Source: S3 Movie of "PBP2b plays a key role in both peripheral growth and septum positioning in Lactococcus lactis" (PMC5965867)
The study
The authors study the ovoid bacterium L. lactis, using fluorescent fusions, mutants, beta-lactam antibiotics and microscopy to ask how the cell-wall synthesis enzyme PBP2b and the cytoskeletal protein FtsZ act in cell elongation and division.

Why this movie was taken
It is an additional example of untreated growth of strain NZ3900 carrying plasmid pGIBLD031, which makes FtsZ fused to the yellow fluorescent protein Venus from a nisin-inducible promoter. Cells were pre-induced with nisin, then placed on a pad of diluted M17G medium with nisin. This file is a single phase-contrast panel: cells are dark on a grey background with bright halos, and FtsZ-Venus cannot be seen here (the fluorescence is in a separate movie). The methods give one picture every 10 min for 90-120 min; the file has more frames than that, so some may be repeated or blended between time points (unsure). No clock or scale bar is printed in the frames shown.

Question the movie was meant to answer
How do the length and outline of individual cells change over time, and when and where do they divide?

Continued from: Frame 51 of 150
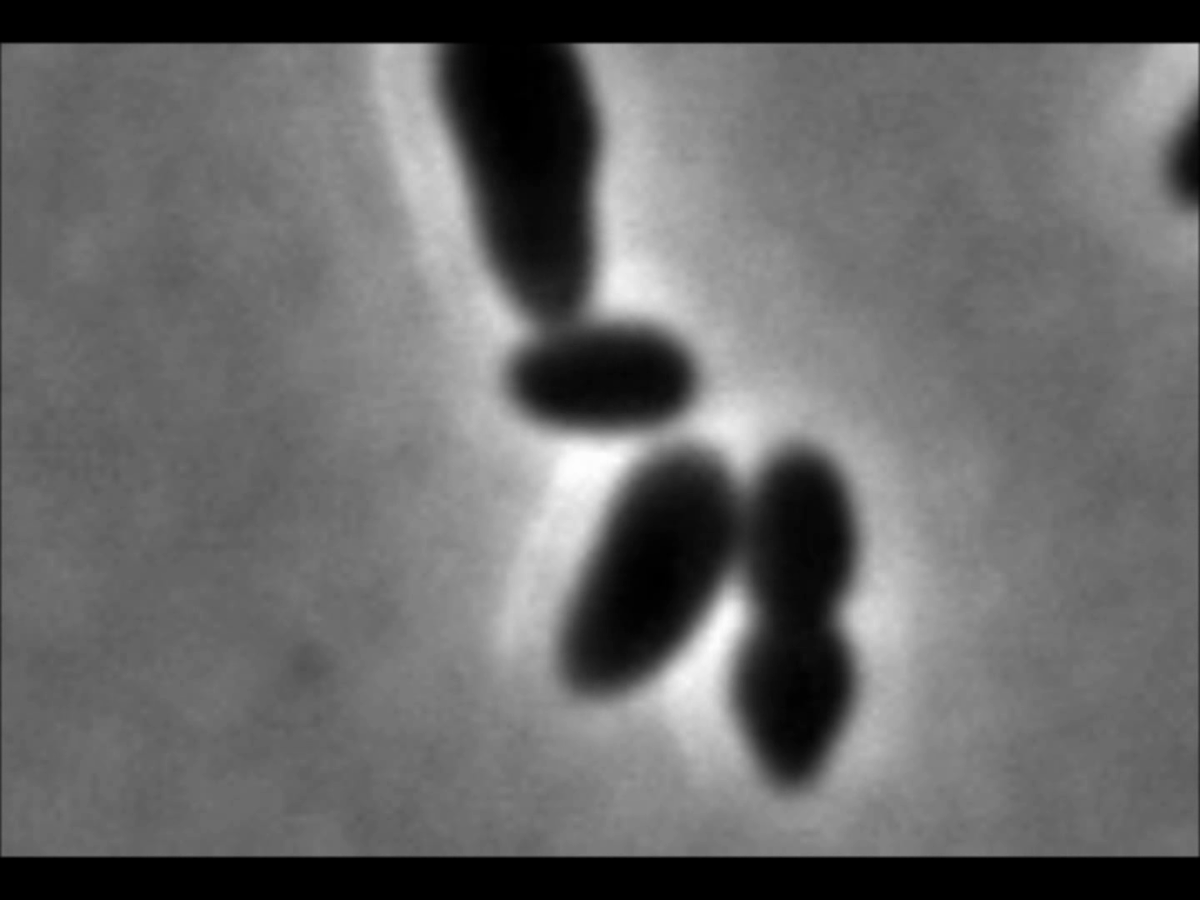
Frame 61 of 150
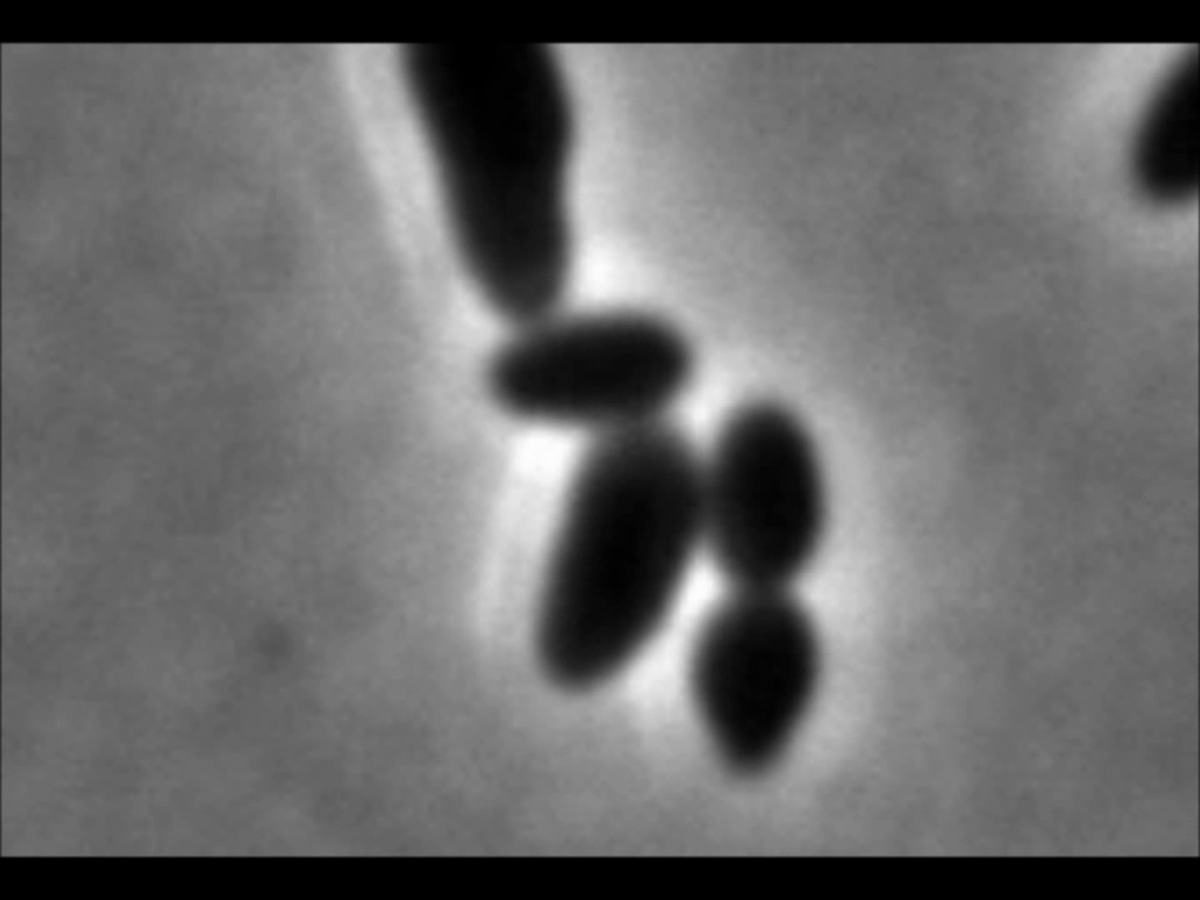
The right-hand cell of the V-shaped pair is close to separating, over what is probably one more 10-min step. Its waist has gone from under two-thirds of the cell width to about one-third and looks paler, so little cell thickness remains there. Septal synthesis, and probably hydrolases splitting the septal wall, are rounding the flanks into two new poles. The daughters are nearly equal in length and still joined; phase contrast cannot show whether their cytoplasms are already sealed apart.

The dividing cell has lengthened by about 8%, the short cell by about 5% and the partner by only about 3%. In the dividing cell, some of that gain may be outgrowing new poles rather than peripheral elongation.

Allowing for stage drift, the club-shaped cell's tip has advanced and the short cell has tilted and come to touch the partner, which has swung toward its neighbour. Growth pushing through these contacts is a likely cause. The club's dent looks slightly deeper, but is still far from a full constriction.

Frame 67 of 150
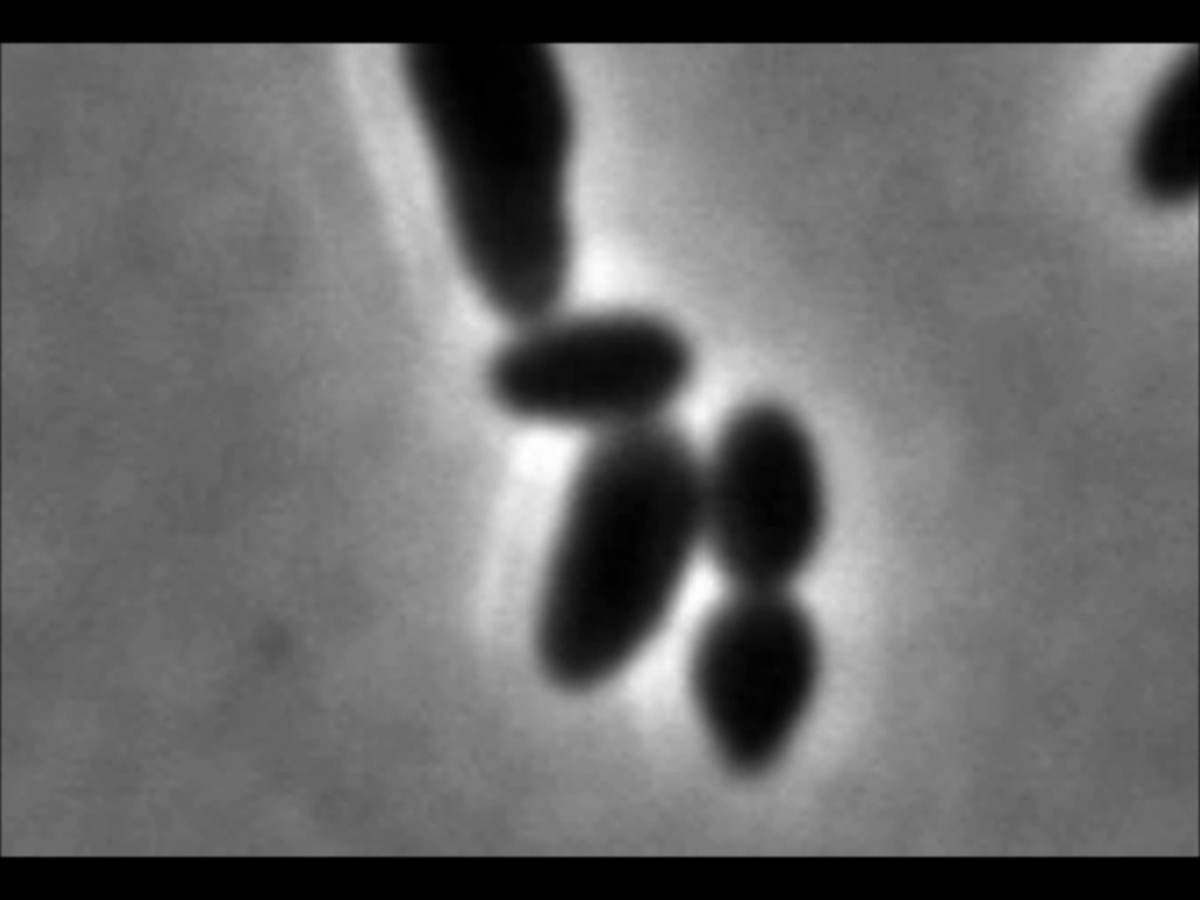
The cells have not visibly changed. The dividing cell's daughters are still joined at the same narrow, pale waist, the partner still has no waist, and every contact persists. This is almost certainly one time point held on screen, so the persisting link is not evidence that separation has stalled.

The held picture does show that the two daughters differ in shape despite their nearly equal lengths. The outer daughter tapers to a point at its old pole, while the inner daughter is a more regular ovoid, and the new poles forming at the waist are blunter than that tip. In ovococci, new wall is added mainly around midcell and old poles are largely inert, so the pointed tip was probably inherited from the mother rather than made in this division. Midcell placement of the septum can thus give daughters of equal length but unequal outline.

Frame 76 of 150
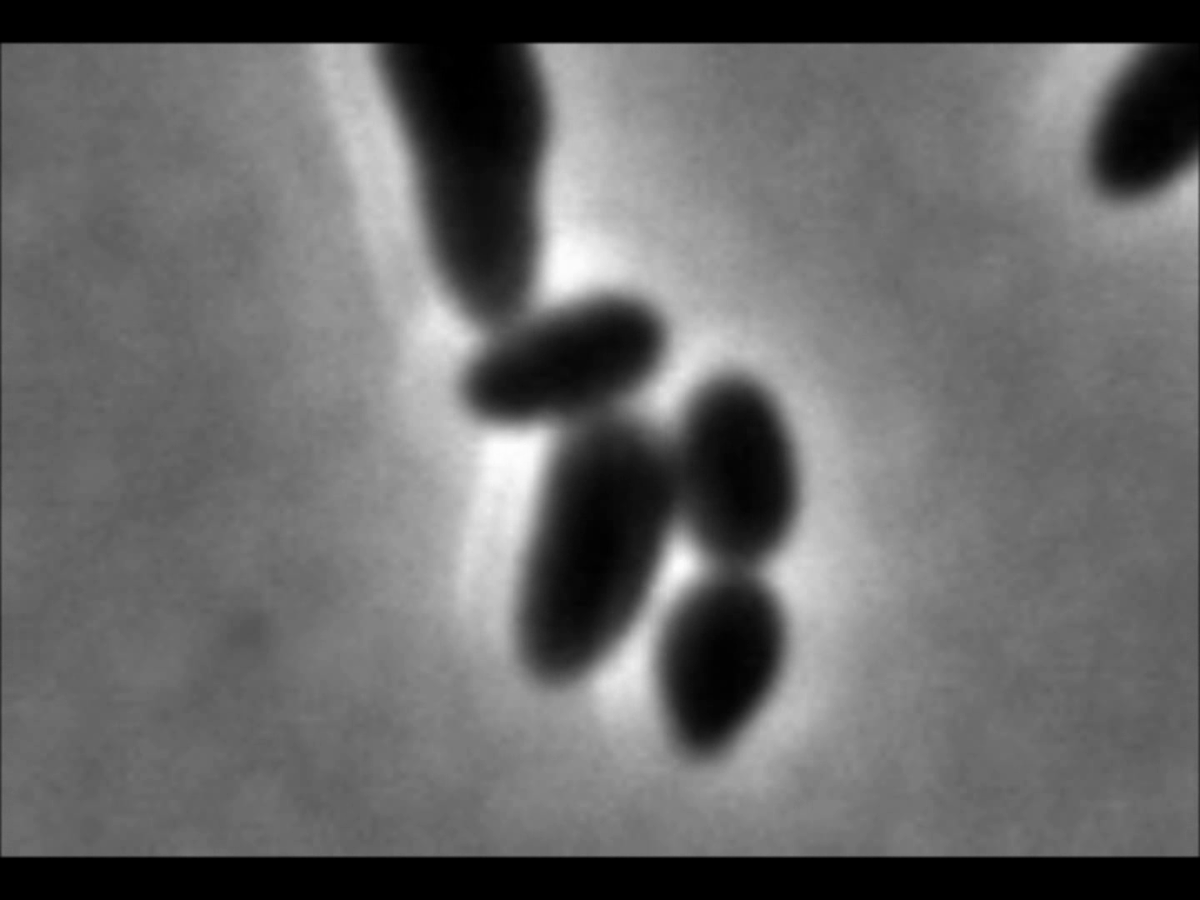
The dividing cell's daughters are now joined only by a thin, pale link, and they bend at it. The angle between their long axes has roughly doubled, from just over 10 degrees to a little over 25, with the outer daughter's tip swung toward the partner. The link therefore seems to act as a hinge, probably because septation is nearly complete and hydrolases are splitting the shared wall. A fully closed septum cannot be confirmed in phase contrast, and separation is not complete.

The pair has lengthened by only about 3-4% and the short cell by about 5%. The partner shows no clear gain and still no waist, so growth is uneven between cells in this step.

Allowing for stage drift, the club-shaped cell's tip has advanced and the short cell has turned by another 15 degrees or so, consistent with growth pushing through contacts. The outer daughter's old pole now looks blunter and less symmetrical; that also shifts its apparent axis, so the hinge angle is approximate. Rolling or focus could explain the blunting, so the pointed outline is weaker evidence of an inherited, inert shape than I suggested.

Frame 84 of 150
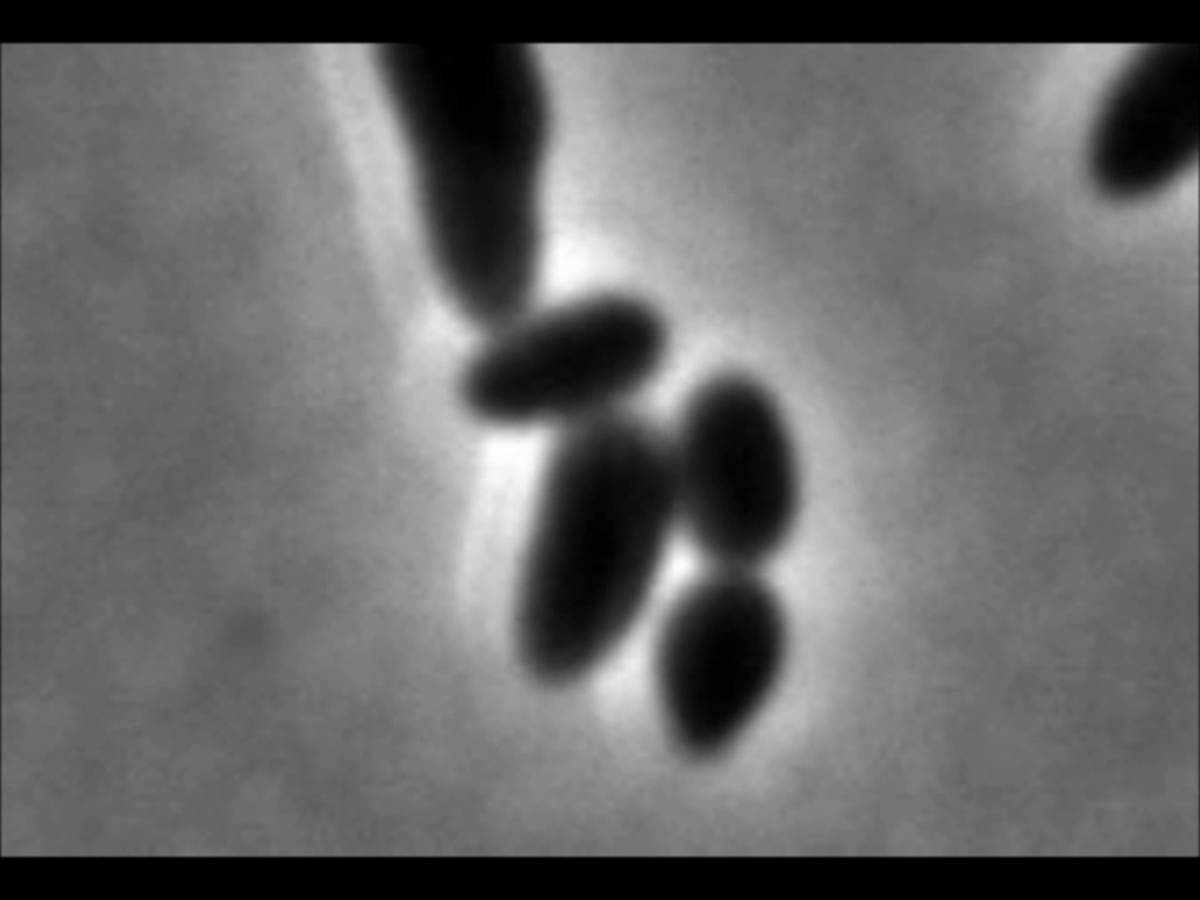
The cells have not visibly changed: the two daughters are still hinged at the same thin, pale link, the partner still has no waist, and all contacts persist. This is almost certainly the same time point held on screen, so the intact link does not mean that separation has stalled.

The steps so far do give a rough timescale. If each picture is 10 min apart, the dividing cell went from a shallow two-sided notch to this link in about 40 min. Over the same period its length gains of about 3, 12, 8 and 3% compound to a little over a quarter, implying a length doubling time of just under two hours. This average is more reliable than my single-step estimates. Visible constriction would then fill about a third of a doubling time, with the cell pair still lengthening throughout. Some of that gain probably comes from building the new poles rather than from peripheral elongation, which outlines alone cannot separate.

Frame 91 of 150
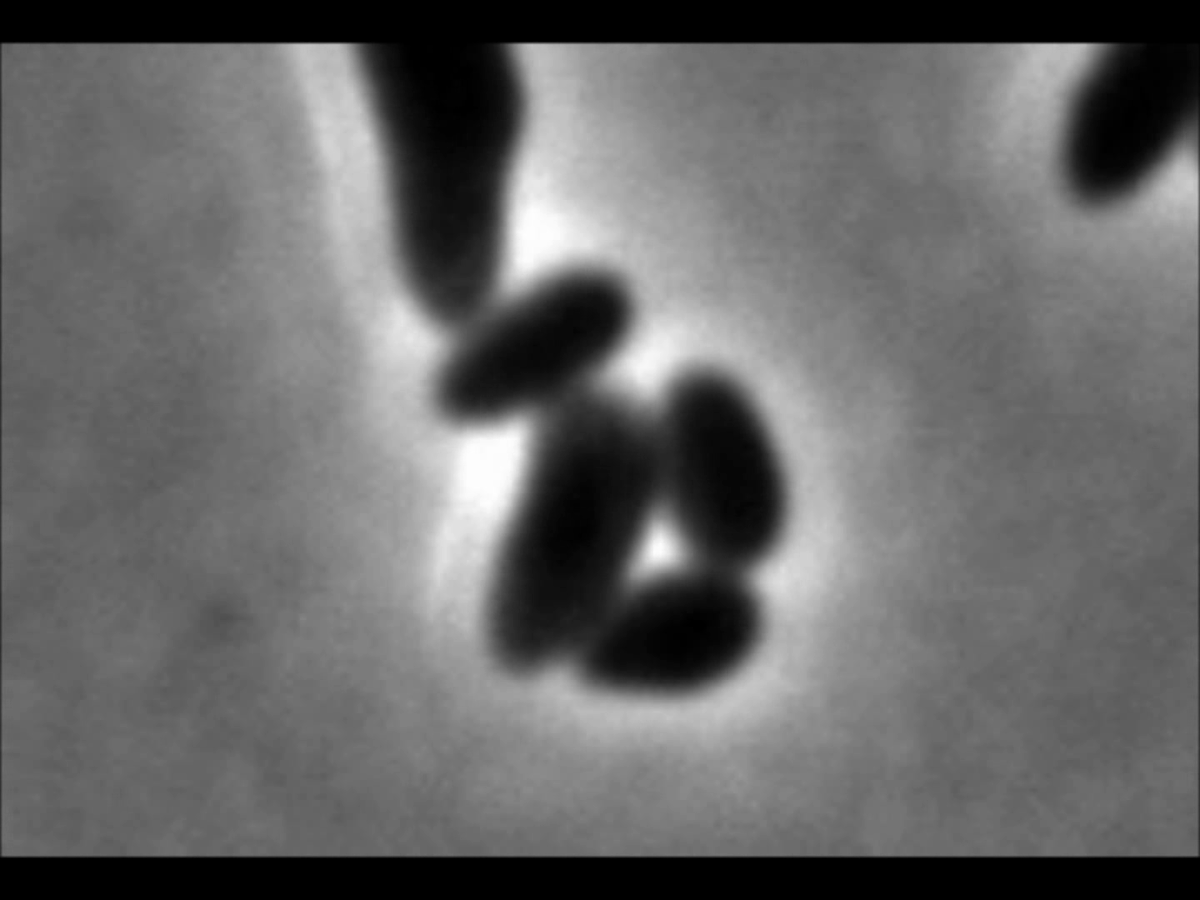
The two daughters have folded sharply at their division site, which supports the hinge reading and suggests that the shared septal wall is now largely split. The outer daughter has swung through just over 50 degrees, bringing its old pole against the partner's far end, while the inner daughter tilted slightly the other way. Their axes now lie close to a right angle, yet a narrow contact persists, apparently off-centre and on the inside of the fold. Hydrolases may have opened the outer side first, leaving a wall remnant there; simple adhesion is also possible.

Growth and pad pressure could have folded the weakened joint. Because the fold falls within one probable 10-min step, it could equally have been a rapid snap as a gradual turn.

The inner daughter and short cell look slightly longer, and the short cell has rotated about 10 degrees further. The partner still has no waist, although its softer focus could hide a shallow one.

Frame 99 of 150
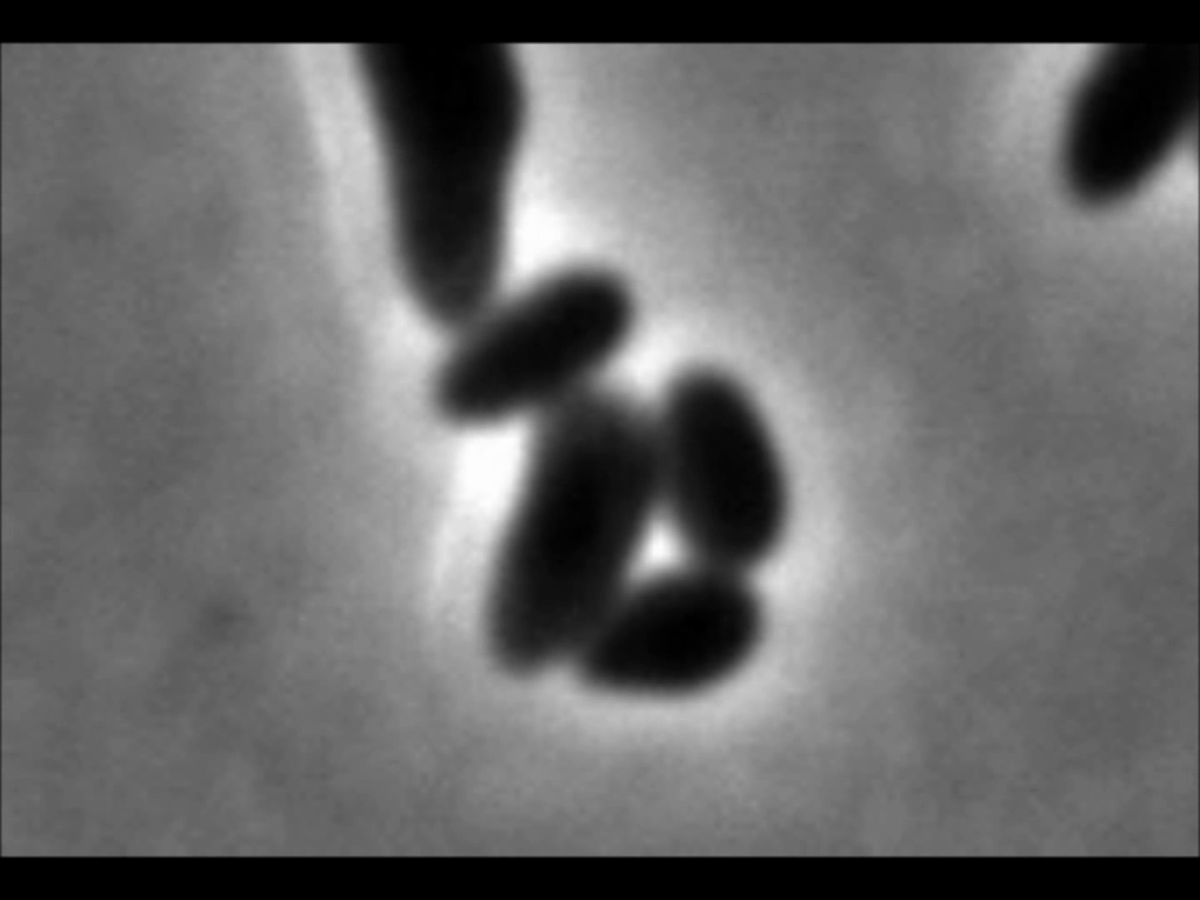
The cells have not visibly changed: the folded daughters keep their narrow contact and near right angle, and the partner still has no waist. This is almost certainly one time point held on screen, so the remaining contact does not show that the final wall splitting has stalled.

The held picture does qualify an earlier reading. The partner looks wider and softer-edged than its neighbours and paler toward the end touching the short cell, so crowding may have tilted it or lifted it out of focus. A tilted cell looks shorter than it is, so the missing length gain I took as uneven growth may be partly a projection effect.

The short cell is now a little longer than either daughter but no wider, and has no waist. That fits a cell somewhat past birth that is still elongating before visible constriction.

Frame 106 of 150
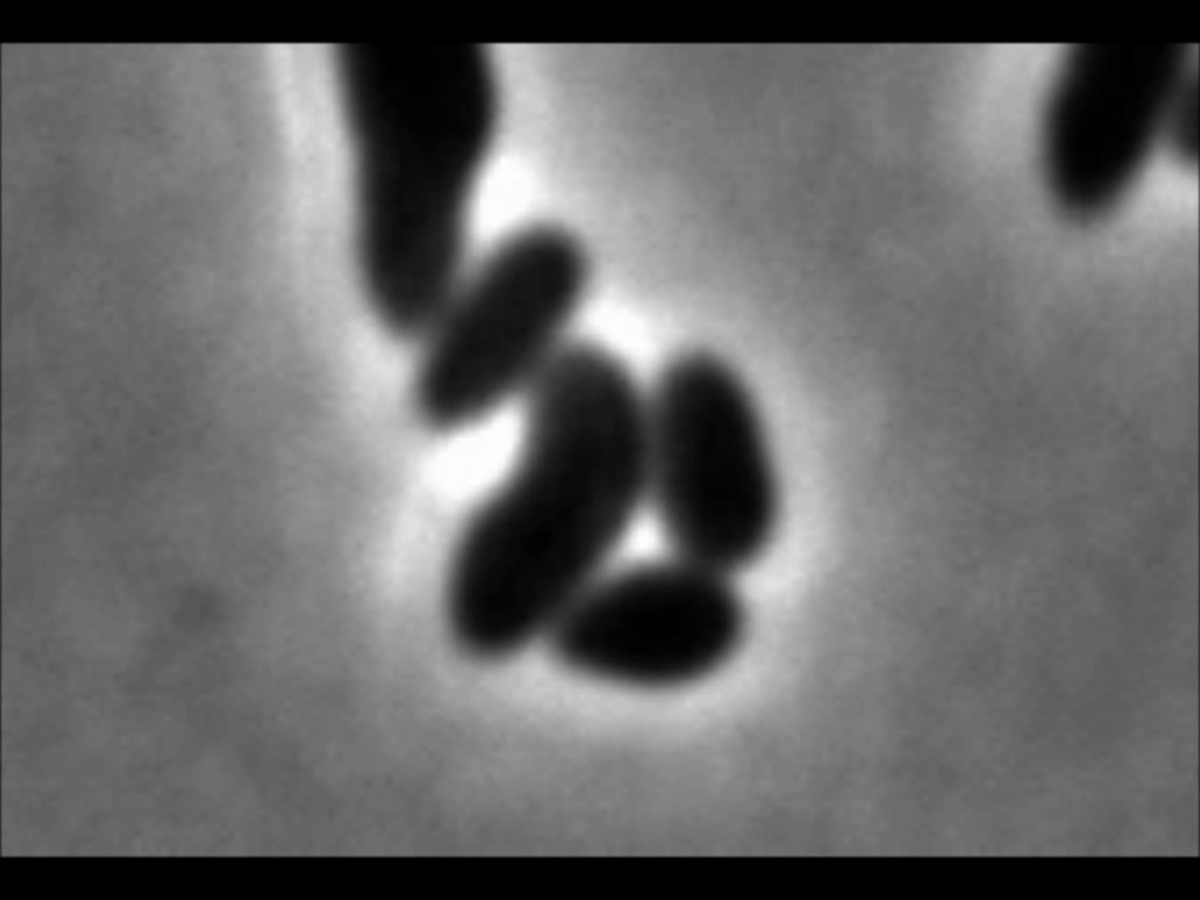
The partner cell probably now has a division site of its own. One flank, facing away from the folded daughters, has an indentation near midcell, the cell bends there by roughly 25-30 degrees, and its body is about 15% narrower at the bend than in either half. An early septum would narrow the cell and create such a weak point. The opposite flank stays smoothly convex, so crowding may also have helped bend the cell. In the companion fluorescence movie of these same cells, FtsZ-Venus lies close to this bend at the same picture, which favours septation.

The partner also looks sharper and roughly 15% longer, more than in any earlier step. It has probably settled flatter, which supports the tilt explanation for its missing growth and makes my earlier "no waist" readings less reliable.

The inner daughter has lengthened by about 5% and the short cell by about 3%, but the outer daughter shows no gain, so growth after near-separation is clear in only one of the two; the daughters still touch at the fold. The short cell has turned nearly another 20 degrees between its neighbours, probably pushed by their growth. The club-shaped cell's dent is slightly clearer but remains shallow.

